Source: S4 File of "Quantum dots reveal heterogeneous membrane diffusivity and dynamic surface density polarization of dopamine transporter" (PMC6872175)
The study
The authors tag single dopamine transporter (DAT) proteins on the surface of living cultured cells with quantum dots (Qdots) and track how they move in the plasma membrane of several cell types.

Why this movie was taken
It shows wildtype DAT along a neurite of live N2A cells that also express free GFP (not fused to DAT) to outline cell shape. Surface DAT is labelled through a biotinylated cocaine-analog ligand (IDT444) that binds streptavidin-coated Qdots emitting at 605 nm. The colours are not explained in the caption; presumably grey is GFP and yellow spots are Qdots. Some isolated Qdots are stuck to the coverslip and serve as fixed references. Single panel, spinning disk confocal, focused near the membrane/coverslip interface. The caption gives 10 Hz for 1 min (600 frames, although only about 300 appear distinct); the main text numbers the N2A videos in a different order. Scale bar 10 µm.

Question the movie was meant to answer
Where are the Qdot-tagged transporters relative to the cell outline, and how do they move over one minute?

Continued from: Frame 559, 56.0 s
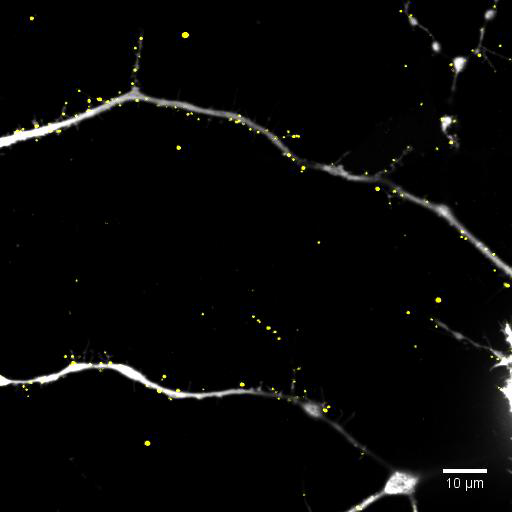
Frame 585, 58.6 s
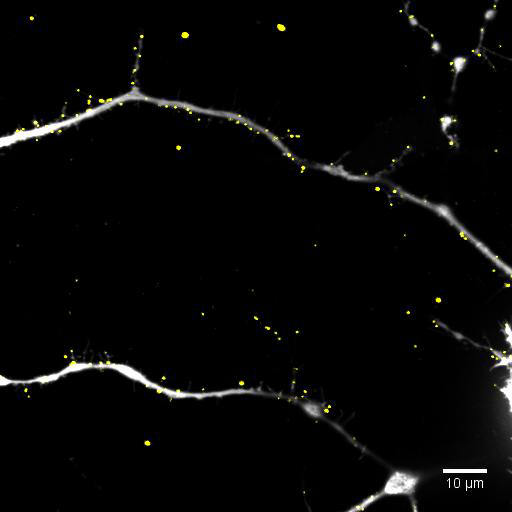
Tagged DAT again reverses direction. At the tip of the fine process entering from the right, the Qdot that had moved past visible GFP holds its outward position until 57.7 s, then returns about 0.8 µm toward its stationary neighbour. Out-and-back movement beside a Qdot that stays put favours diffusion on a thin extension over steady transport.

In the detached chain, the upper two signals close up into one while the lower end stays put, through approach or blinking. The separate Qdot beside it flickers back on near its old place. The side-branch tip signal, dark for most of the preceding two seconds, is back in place by about 56.4 s, as blinking would look. The large off-cell signal appearing by 58.6 s is probably another aggregate.

Over the minute, tagged transporters remain mostly along neurite margins and probable filopodia, where they wander over micrometre distances with pauses and reversals. Whether binding or membrane shape restrains them remains unresolved here.

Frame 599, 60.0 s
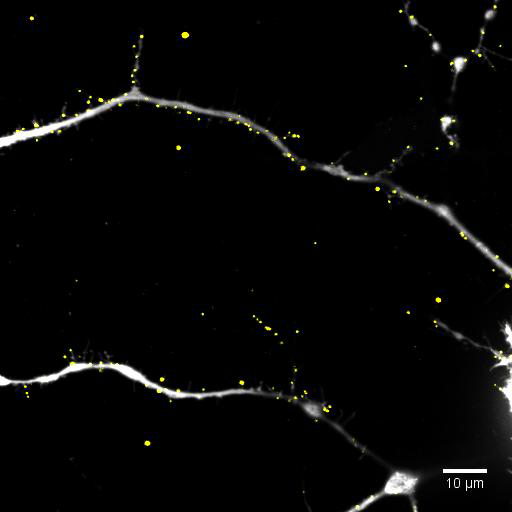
Tagged DAT is still wandering locally when the movie ends. In the detached chain above the lower neurite, the two upper signals that had closed up resolve again by 59.3 s, now into three Qdots. The lowest Qdot moves about 1 µm outward while the bright middle one holds its place, so the row lengthens from about 7.3 to 8.8 µm. The upper closure was therefore temporary. Transporters probably drifted apart along one thin filopodium, though a Qdot switching on could supply the extra signal. Beneath the right part of the upper neurite, the outermost Qdot of the small group ends about 0.8 µm closer to the neurite, undoing its earlier outward shift.

The large off-cell signal vanishes, reappears about 3 µm away by 59.5 s and is gone at 59.8 s, which supports a loose aggregate.

The coverslip-bound Qdots are where they began, so these last rearrangements again fit restrained, reversible diffusion within the membrane rather than directed transport.

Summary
DAT clears dopamine only while it sits in the surface membrane, so its position and lateral mobility help set where uptake can occur. Each cell-associated Qdot should report one or a few surface transporters. From 0 s, tagged DAT lies along neurite margins, around swellings and on slender protrusions, and this broad pattern persists to 60 s. Within it, transporters shift by one to a few micrometres, pause and reverse. A Qdot beside the lower neurite steps about 1 µm inward near 8 s, moves about 1.5 µm back outward by 43.7 s and partly returns by 48.2 s. Another shuttles along a side branch of the thin process nearby, covering nearly 2 µm between 44.9 and 46.4 s. A third goes out and back at a fine process tip between 53.6 and 58.6 s. Beside the upper neurite, signals repeatedly merge and separate. The detached chain above the lower neurite keeps its line while its Qdots respace independently; one slides about 3 µm toward the thin process and back within 30 s. The chain's visible length also changes because Qdots blink. These motions fit restrained diffusion along thin membrane. No net flow or clear internalisation is seen.

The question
Tagged DAT is found mostly at the neurite edges and on fine protrusions, some visible with GFP and others inferred from aligned Qdots. The GFP outline is one still picture under all frames, so it locates the transporters but cannot show whether neurites or filopodia moved. Over one minute many transporters wander locally, often along a protrusion, while others barely move. Coverslip Qdots wander by no more than about 0.15 µm, which excludes drift, whereas about 40% of cell-associated and other tracks spread by more than 0.4 µm. Among mobile tracks, mean squared displacement rises more slowly than time (exponent about 0.6 between 1 and 5 s), and mean displacement along each long neurite is indistinguishable from zero, as restrained diffusion predicts. The clearest movements are at 7.5–8.4, 37.7–38.3, 41.8–48.2 and 53.6–58.6 s. Blinking, crowding and defocus confuse identities, so these values are rough and no reliable diffusion coefficient is claimed. Stationary spots could be restrained DAT or Qdots stuck to glass; one beside the small group under the right part of the upper neurite is as still as the coverslip references and is probably stuck.

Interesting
First, the detached chain lies roughly 10–17 µm from the lower neurite's shaft, with little or no visible GFP beneath it, but in line with the thin process rising there. In the authors' 15-minute movie of the same field (S5 File), Qdot positions fill in a branching line from the chain, and from the separate Qdot beside it, down to that process. It is therefore probably a branched, very thin filopodium or retraction fibre of the lower neurite (fairly high confidence). A membrane dye filmed live would show the tube and whether it bends.

Second, neighbouring Qdots repeatedly merge and separate, for example beside the upper neurite's descending stretch. This could be chance meeting in narrow membrane, or brief association, since DAT oligomers are known from other work [PMC8010718] (low confidence in association). Two-colour monovalent Qdots, compared with simulated independent diffusion, would separate these and test for crosslinking by multivalent streptavidin.

Third, tagged DAT looks plentiful on fine protrusions. In other cells wild-type DAT is enriched in filopodia and cell edges, this needs its outward-facing form, and cocaine-like ligands bind and stabilise that form [PMC5511133]. A preference for curved membrane is thus plausible here, but focal height and the ligand could bias the count (moderate confidence). Counting Qdots per membrane area in three dimensions, using extracellular epitope-tagged DAT and a non-DAT membrane protein, would test it.

